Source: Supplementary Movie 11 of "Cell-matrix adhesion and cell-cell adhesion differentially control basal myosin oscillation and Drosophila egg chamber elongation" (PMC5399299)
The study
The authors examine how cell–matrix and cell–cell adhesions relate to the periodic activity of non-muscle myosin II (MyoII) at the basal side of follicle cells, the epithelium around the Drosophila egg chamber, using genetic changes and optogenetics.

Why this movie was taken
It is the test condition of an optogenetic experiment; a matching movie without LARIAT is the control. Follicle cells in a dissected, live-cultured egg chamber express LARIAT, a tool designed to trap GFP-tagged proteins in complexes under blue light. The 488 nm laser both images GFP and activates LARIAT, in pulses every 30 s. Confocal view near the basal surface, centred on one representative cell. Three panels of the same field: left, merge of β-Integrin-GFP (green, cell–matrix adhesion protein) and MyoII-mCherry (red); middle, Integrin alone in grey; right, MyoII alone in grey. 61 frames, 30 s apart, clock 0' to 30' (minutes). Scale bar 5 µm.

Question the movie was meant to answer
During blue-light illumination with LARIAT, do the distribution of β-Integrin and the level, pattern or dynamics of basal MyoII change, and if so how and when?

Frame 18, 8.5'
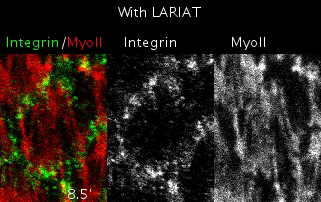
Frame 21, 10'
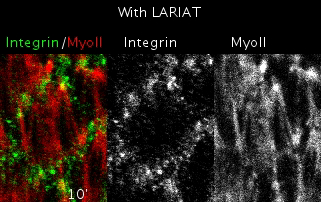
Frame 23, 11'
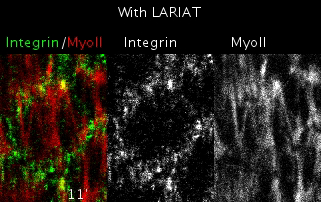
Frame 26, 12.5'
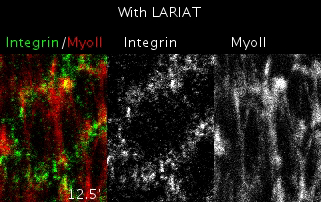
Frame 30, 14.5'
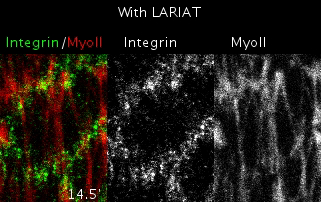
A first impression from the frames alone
After one slow cycle the cell loses broad MyoII refilling but keeps aligned bundles. Seen: basal MyoII is broad near 1' and again near 9.5'. It then falls to little more than a third of the first maximum by 19-20', and after 26' returns only partly and unevenly. Aligned strands survive throughout. Context from my notes: the matching cell without LARIAT refills to the same level about every 9 min. Inference: clustering integrin may spare some bundles while impairing motor loading across the rest of the array. The effect trails the visible coarsening of integrin (mostly over by 4') by more than one pulse, as if adhesion wear or a slow intermediate were needed. Bleaching, focus and natural variation remain open, and MyoII outside this cell also falls.

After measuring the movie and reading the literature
Myosin sheet fades; two fibres persist
While light clusters the integrin adhesion protein in one fly follicle cell, its broad basal myosin fades after one weaker refill and two aligned myosin fibres remain; the fading is already plotted in the paper, and it is not shown that clustering spares these fibres.

The tests that would show a cause could not be run: there is no second integrin-LARIAT cell, actin marker, z-stack, bleach reference or dark recovery. What follows is one cell.

Follicle cells normally fill their basal surface with myosin II every several minutes and then lose it. Here the refill shrinks. Mean inner myosin goes from 76 to 58, refills to 64, falls to 32 at 18-20' and returns to 47. In the one matching cell without the trap, peaks stay at 94, 93 and 94. The fall is therefore real, with a trough near 0.4 of the start.

It is also uneven. Two strands can be followed from about 4' to 30', while other strands thin out. With fixed masks tested on held-out frames, the bright pixels keep at least 0.68 of their maximum and the dim ones reach 0.26. In the two central control cells bright and dim areas rise and fall more closely together.

Several measurements speak against bundle sparing. Pixels brightest at the start fall from 157 to 47, so the early bundles were not protected; the survivors are partly picked by hindsight. The Talin-LARIAT cell keeps broad pulses with lower peaks, and its bright and dim areas fall about equally (0.33 and 0.24). One neighbour without LARIAT keeps a strand over dark gaps for 20 minutes. Myosin around the present cell falls to 0.75, and the Talin control falls mildly. Three field jumps occur, without a step that explains the fall.

The suggested delay is undecided. The brightest integrin pixels rise mostly by 4', as the first reader saw, yet the paper's cluster area grows to about 12-13' and myosin starts to fall before 5'. My own cluster-area measure fell with time and did not reproduce the paper's curve.

The source paper plots a matching trace in Figure 7d, shows the strands in 7c and gives the population loss at n=20 in 7f. Its model in Supplementary Figure 12c draws fewer fibres still carrying myosin after integrin or Talin RNAi. Integrin-null cells are known to have fewer fibres and less myosin, and trapping ROCK also lowers myosin gradually.

I conclude that the main finding is in the paper. Left as new is the late rebrightening of two strands over dark gaps, in one of one cell, unrepeated in Talin LARIAT. Seen: the trace, the strands and the uncoupling. Untested: why the strands remain, and whether integrin trapping has anything to do with it.

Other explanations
1) Ordinary low phase or cell-to-cell difference exposing long-lived fibres, about 45% for the bundle part. For: the no-LARIAT neighbour's strand, 91-143 over gaps 22-29 for 20 min. Against: 2 of 2 central control cells dim bright and dark parts together.
2) Integrin loss leaving fewer fibres, without active sparing, about 30% for the bundle part. For: integrin-null cells have fewer fibres, and early bundles are lost here. Against: two strands rebrighten.
For the mean fall: 3) focus drift as main cause, about 10%; three jumps, but no step matching the fall; slow drift open. 4) Bleaching, about 5%; surroundings fall too, but MyoII partly returns after 26' and Methods state correction. 5) Tissue-wide rundown, about 10%; r(cell, rest) 0.74, though neighbours may carry LARIAT too. Display floor: subtracting one lowers the slope further (0.24), so clipping alone does not explain the uncoupling.

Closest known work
PMC5399299 (source, opened at passages, figures above): same cell, same mean fall, and a model with fewer remaining fibres; lacks bundle-versus-gap timing. PMC7263567 (opened at passages): nearest other paper; mys-null cells have fewer fibres, F-actin in fibres down 60%, MyoII down 40%, fibres hardly detectable by stage 10; chronic loss, no strand time course. PMC5865161 (opened at passages): ROCK-GFP LARIAT gradually reduces MyoII pulses; other target. PMC4759631 (opened at passages): coordinated assembly and disassembly of actin and myosin fibres in normal oscillation. What is left as new: late rebrightening of two strands over dark gaps in one cell. PMC11001887 and PMC9752845 seen only as search results.

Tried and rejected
Field jumps as cause of the fall: no matching step. Saturation: under 1%. Integrin mean as focus or bleach reference: unusable. My fixed-threshold cluster area fell with time (95.9 to 39.2 px at threshold 60), opposite to Fig 7d, so I cannot independently reproduce the paper's cluster growth. My earlier statement that the lag 'fails' is withdrawn as too strong: the 99th percentile points the other way. Percentile slopes were checked with fixed, held-out masks; early and late masks disagree on sparing, which is reported as a limit. Unaligned strand tracking was replaced by the aligned version.

